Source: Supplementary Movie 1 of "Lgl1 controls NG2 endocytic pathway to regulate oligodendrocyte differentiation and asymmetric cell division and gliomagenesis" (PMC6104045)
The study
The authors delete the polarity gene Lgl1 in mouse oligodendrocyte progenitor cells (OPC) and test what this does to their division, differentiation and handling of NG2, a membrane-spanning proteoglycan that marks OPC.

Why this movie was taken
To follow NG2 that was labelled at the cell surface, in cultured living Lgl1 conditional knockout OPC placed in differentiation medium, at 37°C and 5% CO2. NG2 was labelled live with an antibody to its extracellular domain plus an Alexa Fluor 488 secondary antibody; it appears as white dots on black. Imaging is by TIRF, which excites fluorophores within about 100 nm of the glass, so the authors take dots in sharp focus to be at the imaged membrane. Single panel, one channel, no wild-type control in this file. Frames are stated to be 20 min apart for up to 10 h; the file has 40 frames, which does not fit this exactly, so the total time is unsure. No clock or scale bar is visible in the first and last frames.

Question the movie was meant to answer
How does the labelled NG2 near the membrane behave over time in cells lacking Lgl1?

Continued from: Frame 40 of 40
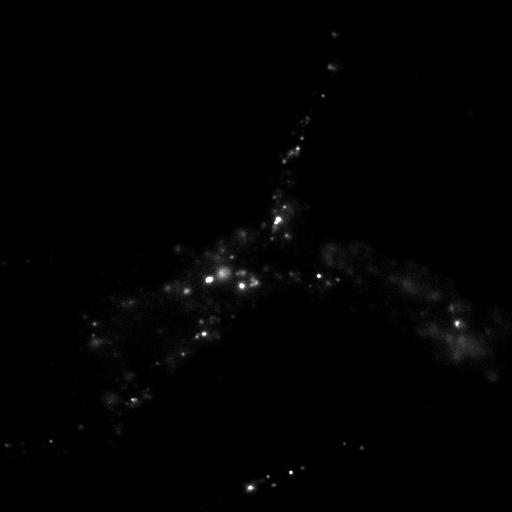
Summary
The progenitor carries NG2, a membrane-spanning proteoglycan, in clusters at or near its adherent membrane. The antibody tags only NG2 that was exposed during labelling, so the movie follows an ageing pool. Clusters redistribute at every time point, and the near-membrane pool also shifts slowly: the right arm's share of the label falls from about 60% to 30%, while the part left of the junction rises from about a third to two-thirds (frames 1–40). The left end also fans out, with many more small puncta from frame 12 and a diffuse sheet from about frame 29. NG2 may have moved across, or the arm may have lifted as the left side flattened.

Large compartments usually vanish within one or two time points. At frames 8, 14–15, 19 and 34 their arrival adds signal that visible puncta cannot supply, so endosomes probably rise into the TIRF layer and sink again. One probable compartment travels from the upper process into the broad region (frames 25–28). Below the cell, a row of puncta advances throughout, slowing at frames 28–36 and moving several times faster at 37–40. Frame 40 would be about 13 h at the stated 20 min interval, or about 10 h if the stated duration is right.

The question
In this Lgl1-deficient progenitor, labelled NG2 stays near the glass, clustered and mobile. Its total ends about 5% below frame 1, having swung between about 12% below and 20% above. Spots fixed to the glass lose about half their signal or more, so some bleaching is likely and exchange with deeper NG2 may help keep the cell bright.

The movie answers the descriptive question partly. In most of the cell, puncta can be matched between time points little better than by chance; only the outer right arm and the row below do clearly better, so most other paths are guesses. TIRF cannot separate surface NG2 from vesicles just beneath it. Repeated change in brightness and focus fits continuous endocytosis and recycling, but tests neither. In fibroblasts NG2 enters endosomes through the adaptor Stonin1 (PMC4600748), and receptor crosslinking can itself promote uptake (PMC4700114). Without a wild-type control, the movie cannot show that Lgl1 loss causes this behaviour, or that NG2 persists abnormally.

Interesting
First, the row below the cell travels outward while its members rearrange, as cargo on an extending process or on a neighbouring cell's process would. I am confident of the movement and its late burst, less so of its carrier. A membrane dye with faster imaging would tell.

Second, haze in the outer right arm holds its place from frame 10 to 40 while the arm's inner haze fades by more than half. It may be a less mobile NG2 store such as late endosomes, or raised membrane. My confidence is low. Varying TIRF depth, confocal stacks and LAMP1 co-labelling would test it.

Third, very bright compartments recur and are short-lived. My confidence is moderate that many enter from deeper in the cell, and low for fusion. Imaging every few seconds with Rab5 or Rab7, surface quenching of Alexa Fluor 488, and monovalent Fab labelling would separate trafficking from antibody crosslinking. Wild-type cells should be compared.

